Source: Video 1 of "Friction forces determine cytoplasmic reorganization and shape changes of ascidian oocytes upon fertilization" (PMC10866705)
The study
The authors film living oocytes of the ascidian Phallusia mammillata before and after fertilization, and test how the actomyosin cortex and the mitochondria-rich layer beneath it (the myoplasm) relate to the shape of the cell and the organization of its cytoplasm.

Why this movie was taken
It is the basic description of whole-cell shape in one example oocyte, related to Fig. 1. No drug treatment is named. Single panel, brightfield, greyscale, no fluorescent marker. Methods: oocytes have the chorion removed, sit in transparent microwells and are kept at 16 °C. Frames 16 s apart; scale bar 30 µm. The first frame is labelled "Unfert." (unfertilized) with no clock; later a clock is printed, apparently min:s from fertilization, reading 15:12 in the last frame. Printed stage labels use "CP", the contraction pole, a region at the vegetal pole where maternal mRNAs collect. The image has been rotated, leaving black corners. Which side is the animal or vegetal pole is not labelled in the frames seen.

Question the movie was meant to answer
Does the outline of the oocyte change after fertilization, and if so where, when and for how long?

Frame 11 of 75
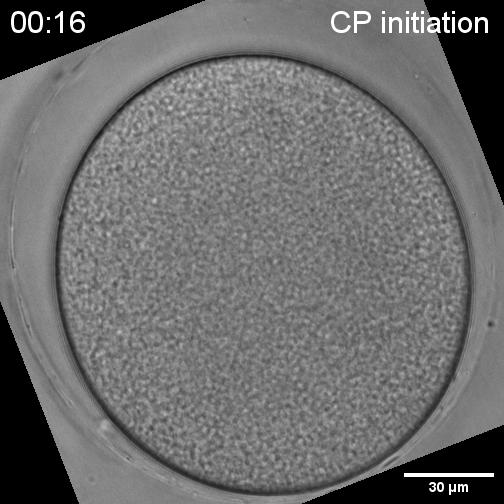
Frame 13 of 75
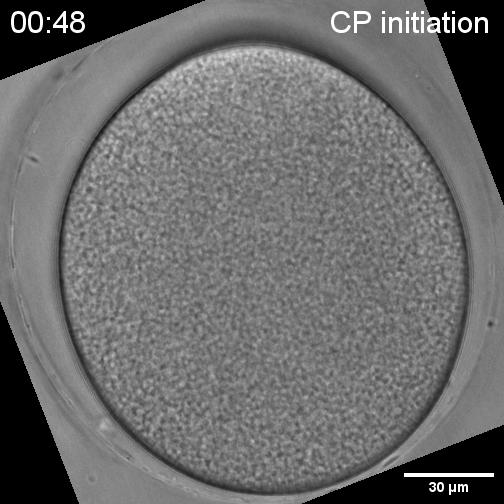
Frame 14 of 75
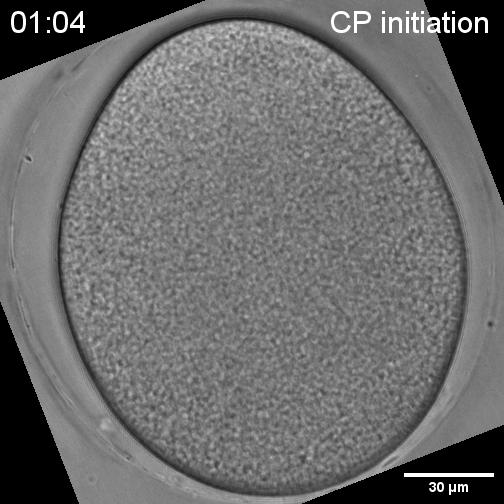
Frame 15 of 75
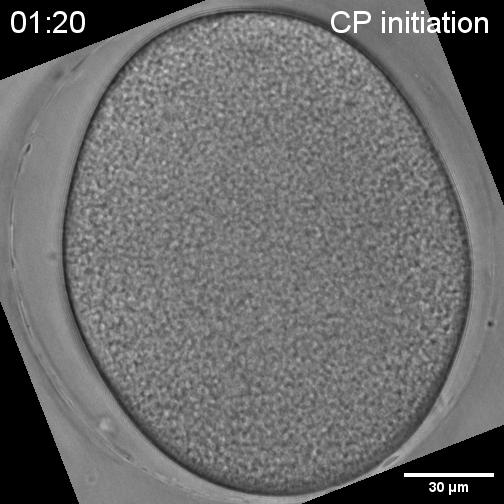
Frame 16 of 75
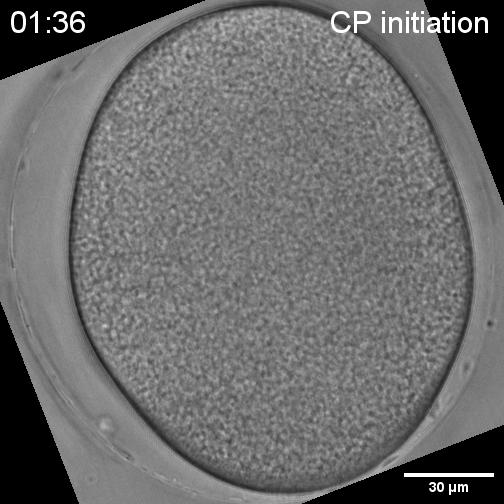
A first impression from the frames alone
The same axial stream accompanies opposite shape changes in the two contraction episodes. Seen: in the first episode, axial granules stream toward the animal end while the egg lengthens (00:16-01:04, to about 163 µm by 01:36). In the second, most of the lengthening (09:20 to about 11:12) happens while axial yolk still moves vegetalward. The animalward stream starts only near 11:28, and the egg then shortens and widens abruptly at 12:16-12:48. Inference: the second 'stretch and round-up' is probably not a weak repeat of the first. It may be two overlapping processes: a slow girth or animal-cap tensioning near meiotic exit, then a separate vegetalward cortical contraction that acts on an already elongated cell and rounds it. If so, the same cortical contraction can lengthen or shorten the cell depending on its starting shape and tension map. The background does not mention a second stretch.

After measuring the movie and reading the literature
A second contraction rounds an already stretched egg
In one filmed sea-squirt egg, about twelve minutes after fertilization, yolk again flows up the middle while material just under the surface flows down, as in the first minutes, but this time the already stretched egg mostly rounds up instead of first lengthening.

What is missing comes first. The relation of yolk flow to shape could be measured in one egg only. The direct test of late cortical actin flow, in Video 4, was essentially negative (about -2.5 µm/min, against -22 to -31 in the first pulse). No calcium, tension or 3D data exist for the late event, so its cause is untested.

After fertilization this ascidian egg stretches along its animal-vegetal axis twice. The first reader said the same yolk stream goes with lengthening the first time and shortening the second. I traced the outline and measured granule flow.

The timing is right. At 9:20-11:12 aspect ratio rises from 1.115 to 1.180 while core yolk drifts slowly vegetalward or diverges (the animal third moves animalward at 9:20). Animalward flow begins at 11:28, peaks at 11 µm/min, and length falls from 157.5 to 149.2 µm between 12:00 and 12:48. Subtracting the motion of the outline leaves the sign unchanged, and granules just below the surface move the opposite way at up to 11.7 µm/min.

The contrast is overdrawn. In the first episode the animalward stream covers lengthening and much of the rounding (+30 µm/min at 1:52, +12.6 at 2:08; a check, fewer valid vectors). One pulse already contains both shape changes; in this egg the second keeps the rounding and nearly lacks the lengthening. Also, 9:20-11:12 adds only 2.4 µm of length; it is mainly a 4 µm narrowing.

Late elongation then rounding occurs in 4 of 4 untreated eggs. Vegetal actin clearly rises again around rounding in 2 of 3 labelled eggs (Videos 4, 7); in Video 3 the rise is small, and that egg still lengthens just before rounding. The paper's averaged vegetal actin and myosin plots show no obvious second rise. A second contraction pulse is still my best reading, at about 0.7.

Girth or cap tension for the narrowing is weak: animal actin falls then in Video 3, and in Video 4 the polar body came minutes earlier. That starting shape decides the outcome fits 9 of 9 pulses, but only one pulse separates shape from strength.

The source paper plots the parts: the late aspect-ratio hump, animalward flow at 13 min and a vegetalward actin band just after 12 min. Its text says only that the pole slowly retracts. Figs 3-6 and some extended figures were not opened. What remains new is modest: in one egg, the second flow starts about two minutes after the second elongation and accompanies rounding. Decisive tests: yolk PIV with calcium and myosin imaging at 9-16 min in several eggs.

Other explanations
R1. Tilt, drift or focus artefact.
FOR: the egg moves, the rim blurs at 12:16-12:48, section area changes in the first pulse (15,856 to 16,963 µm2).
AGAINST: centroid-corrected flow keeps its sign; rim and core move oppositely; area is nearly stable at 9:20-11:28 (16,240 to 16,342 µm2); a late hump occurs in 3 of 3 other untreated eggs. Likelihood 0.05. Some tilt contribution to AR is not excluded (no 3D data).

R2. The second hump is one process: passive CP absorption and relaxation, no new contraction.
FOR: the paper describes only slow CP retraction; vegetal actin is falling at 9-10 min; my Video 4 cortical flow test found almost no late flow.
AGAINST: abrupt vegetalward rim flow up to 11.7 µm/min at 12:16 here; vegetal actin rising again in 2 of 3 eggs; a third flow onset at 14:56. Likelihood 0.2 for the rounding; about 0.6 that relaxation and absorption, rather than active girth tension, account for the earlier narrowing.

R3. Narrowing driven by active girth or animal-cap tension at first meiotic division (the first reader's idea).
FOR: animal actin is high at 9:04-9:20 in Video 3 (ratio 1.35); polar body 1 appears near 9:36 here and 9:20 in Video 7.
AGAINST: in Video 4 the polar body is present by 6:40 although narrowing is at 9:20-9:52; in Video 3 animal actin falls during narrowing; tension not measured. Likelihood 0.3.

R4. The second pulse fails to lengthen only because it is weaker.
FOR: peak core flow 11 versus about 35 µm/min.
AGAINST: one later pulse (Video 7) from a rounder cell, AR 0.974 at 12:16, does lengthen it to 1.037 at 13:04 before rounding to 0.959 at 14:08. Likelihood 0.5; confounded with starting shape.

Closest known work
PMC10866705 (source; opened by passages): nearest. Same: AR hump, bulk-flow and actin-flow kymographs contain the parts, and the return-flow explanation is theirs. Left as new: aligning the second flow with shape in one egg (flow starts about two minutes after the elongation and accompanies rounding), and reading it as a second pulse.

PMC8884010 (opened by passages), ascidian actin in the first cell cycle. Same: fertilization triggers vegetal actin contraction; vegetal F-actin persists to at least 30 min. Differs: fixed time points, no second contraction or bulk flow in the passages read.

PMC7760350 (opened by passages), polar bodies in ascidian eggs. Meiotic context only; no whole-cell shape or flow in the passages read.

PMC3334266 (listing only; not opened). Ca2+ oscillations with coincident cytoplasmic movements by PIV in human oocytes.

From memory, not verified: classical work on repetitive calcium waves in ascidian eggs between meiotic divisions (Speksnijder, Sardet, McDougall, Dumollard) and Roegiers 1999 (cited). These are the likely place for periodic contractions; not found in the open-access search, so novelty is uncertain.

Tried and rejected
- First PIV with a +/-22 px search saturated in the first episode; repeated at +/-44 px, which recovered 1:04-1:20 but not 1:36.
- Video 2 DMSO and nocodazole panels: outline and flow unreliable (jumps up to 98 µm/min, protrusions cut off), so not counted for or against. As measured, DMSO shows no clear late flow and nocodazole gives isolated positive values.
- Video 4 cortical-actin PIV: first vegetalward flow found (-22 to -31 µm/min), late flow essentially absent. Counts against.
- Video 3 vegetal-actin ratio: small late rise, insensitive measure.
- Repeated frames: confirmed and excluded.
- Rigid drift: subtracted; does not explain the sign.

